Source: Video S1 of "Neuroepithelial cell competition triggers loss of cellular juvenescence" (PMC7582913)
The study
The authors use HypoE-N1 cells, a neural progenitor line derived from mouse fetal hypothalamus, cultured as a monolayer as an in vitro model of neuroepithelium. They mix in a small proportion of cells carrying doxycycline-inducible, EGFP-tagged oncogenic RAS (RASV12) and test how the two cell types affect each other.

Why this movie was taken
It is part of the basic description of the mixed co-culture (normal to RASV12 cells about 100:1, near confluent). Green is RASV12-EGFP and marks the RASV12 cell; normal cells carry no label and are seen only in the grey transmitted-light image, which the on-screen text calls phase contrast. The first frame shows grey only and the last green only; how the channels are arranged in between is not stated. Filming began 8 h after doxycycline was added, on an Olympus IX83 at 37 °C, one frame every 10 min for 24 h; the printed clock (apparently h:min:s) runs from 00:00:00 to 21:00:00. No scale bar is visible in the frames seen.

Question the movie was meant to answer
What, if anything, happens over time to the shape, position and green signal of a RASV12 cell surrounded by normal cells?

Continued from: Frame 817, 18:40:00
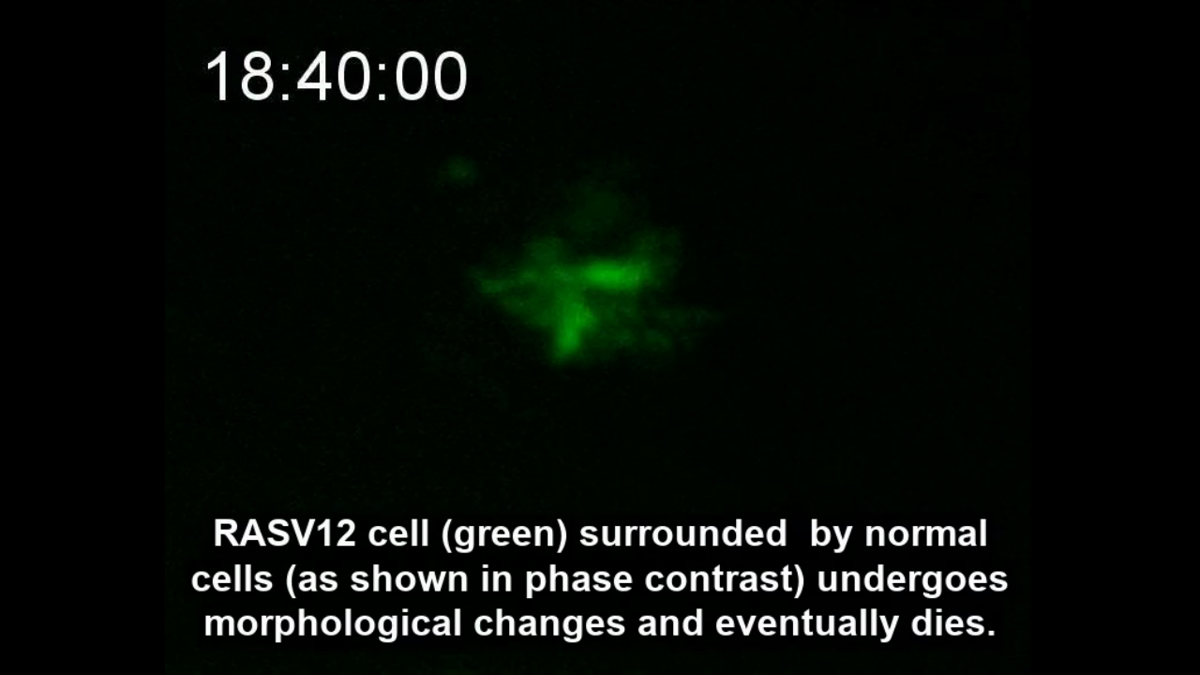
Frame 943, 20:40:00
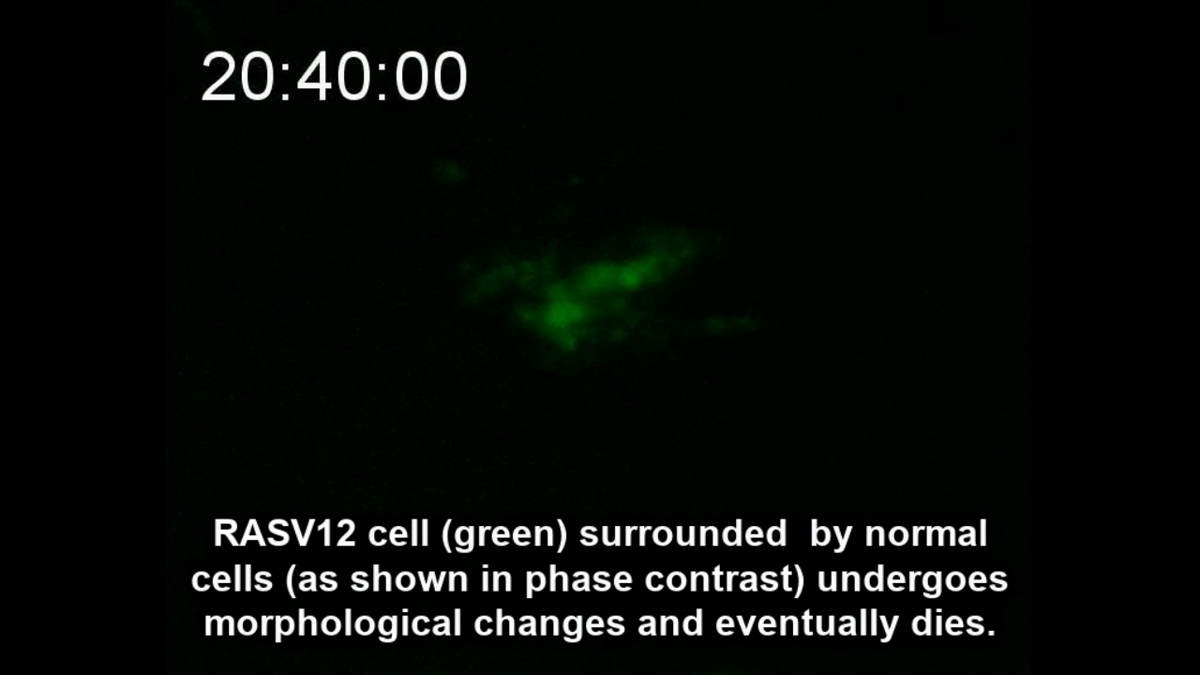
The RASV12 cell is slowly coming apart where it sits, and this is the strongest sign so far that it is failing. The pointed arm thins into a granular strand, with a clump at its tip around 19:40 to 20:00. On the opposite side, the faint streaks reduce to one sliver that shifts outward and has no visible link to the body from 20:10. My view at 18:40 of folds in one largely joined body now looks weaker, although dim bridges could be missed.

The body makes no new broad lobes or spikes, unlike its earlier lively remodelling, so moving neighbours may be drawing out the remains. The dense bar keeps its shape to about 20:00; at 20:10 the thin veil beside it is gone and the bar is tilted and longer, and by 20:30 it is much dimmer. Total EGFP-RASV12 halves over the two hours. Stopped synthesis, degradation, leakage or thinning could cause this; bleaching or focus drift could mimic it. Faint specks appear by 19:40 where the bright granules lay, so some shed membrane may remain there.

No burst of blebs accompanies this breakup, but the sharp contraction at 15:10 and the domes that followed could have been that phase. Apoptotic monocytes also end as beaded strands that shear apart [PMC4490561]. Apoptosis is therefore possible, and death is now likely, but EGFP cannot confirm it or its cause.

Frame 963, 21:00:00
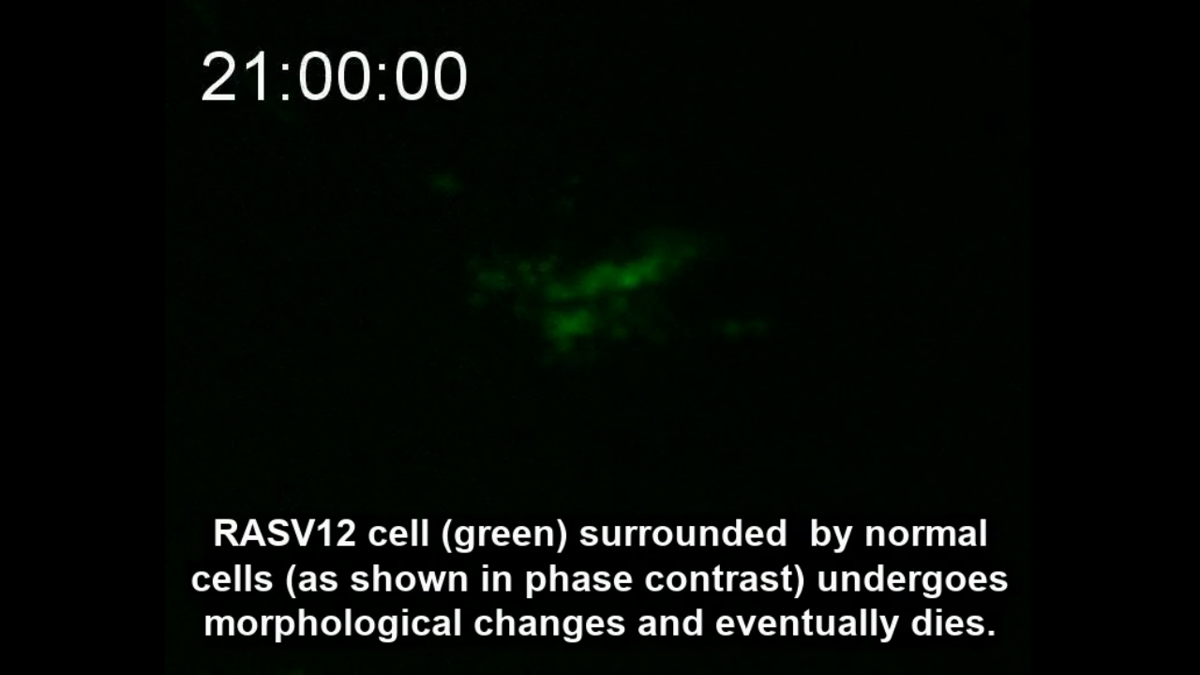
The RASV12 cell continues to disintegrate in place, and the movie ends with a residue of membrane pieces where there was once one lively cell. By 20:50 a dark cleft separates the dense bar from the lower corner, which shrinks and dims through 21:00. The granular strand breaks into separate puncta that then fade, while the opposite sliver shortens and drifts slightly outward. Membrane breaking into vesicles would look like this, and moving neighbours probably help pull the pieces apart; thin links may be too dim to see.

EGFP-RASV12 falls fastest in the lower corner and puncta, while the bar changes less, so bleaching alone is an unlikely cause; local loss or focus shift remain possible. The small spot shed hours ago still glows, which argues against its being in a neighbour's acidic lysosome, where EGFP is quenched.

Death is the best reading, with no clear extrusion. Without neighbours in view or RASV12-only cells for comparison, the movie cannot say whether competition or RAS itself caused it.

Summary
Hypothalamic progenitors form a crowded, adherent sheet, and one cell in it carries EGFP-RASV12, a RAS that stays active and can drive growth signalling, ruffling and actomyosin contraction. The tag shows where the protein is, not how strongly it signals. The mutant is spread and angular at 00:20, then draws in some edges while keeping a long process until about 04:30. EGFP-RASV12 gathers at its narrow end from 05:20. By 07:10 the cell is compact and spiky, with a slowly widening footprint, and it stays attached at a steady size until 14:50. By 15:10 it has abruptly lost about a quarter of its footprint, and then it throws out smooth lobes (15:30 to 15:50) and becomes branched by 17:00. An oval piece separates by 17:20 and nearly vanishes by 17:50. The body becomes ragged, and from 18:40 to 21:00 it breaks into a dim bar, streaks and puncta. Normal cells, seen only in brief transmitted-light views, remain a largely continuous sheet with one persistent cleft within a cell's width of the mutant.

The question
The movie answers this partly. Shape is clear: the RASV12 cell becomes compact and spiky without shrinking for hours, contracts sharply at 15:10, expands into lobes, sheds a piece (17:20) and fragments (18:40 to 21:00). Its position hardly changes, and no extrusion is visible. Total EGFP-RASV12 rises from about 03:00 to roughly three times its starting level near 15:50, dips sharply at 17:50, and falls to about a quarter of its peak by 21:00, though focus and background changes make its level approximate. Death is the best reading of the last frames and matches the caption, but no viability marker confirms it. Transmitted-light views (00:00, 10:30, 15:00, 18:30) are too few to show what neighbours do. With one cell and no RASV12-only control, the movie cannot show that normal cells cause the change.

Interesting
1. Dense EGFP-RASV12 patches, and a rimmed spot at 03:50 gone by 04:10, could mean ruffling and macropinocytosis. In glioblastoma cells, active H-RAS can drive this to a lethal, non-apoptotic vacuolization over days [PMC4329815], but no vacuoles fill this cell. Moderate confidence for folds, low for uptake. Test with fluorescent dextran, an actin reporter and confocal stacks, with and without a macropinocytosis inhibitor.

2. The oval that separates at 17:20 loses its signal about twentyfold while the body loses less than half. Bright granules, absent at 15:00, lie at its former site at 18:30. The cell may shed membrane that ruptures or is engulfed by neighbours before its main breakup. Separation is fairly likely, its fate unknown. Test with labelled normal cells and RASV12 carrying a second, acid-resistant tag.

3. The sharp contraction at 15:10, after hours of steady size, is followed by domed lobes, shedding and beaded strands. This could be the contraction and blebbing of apoptosis stretched over hours, a contractile response to normal neighbours, or mechanical shredding of a failing cell; images 10 to 20 minutes apart would miss single blebs. Moderate confidence that 15:10 starts the decline, low for the mechanism. Test with caspase and membrane-permeability reporters, faster imaging, caspase or ROCK inhibition, and RASV12-only cultures.

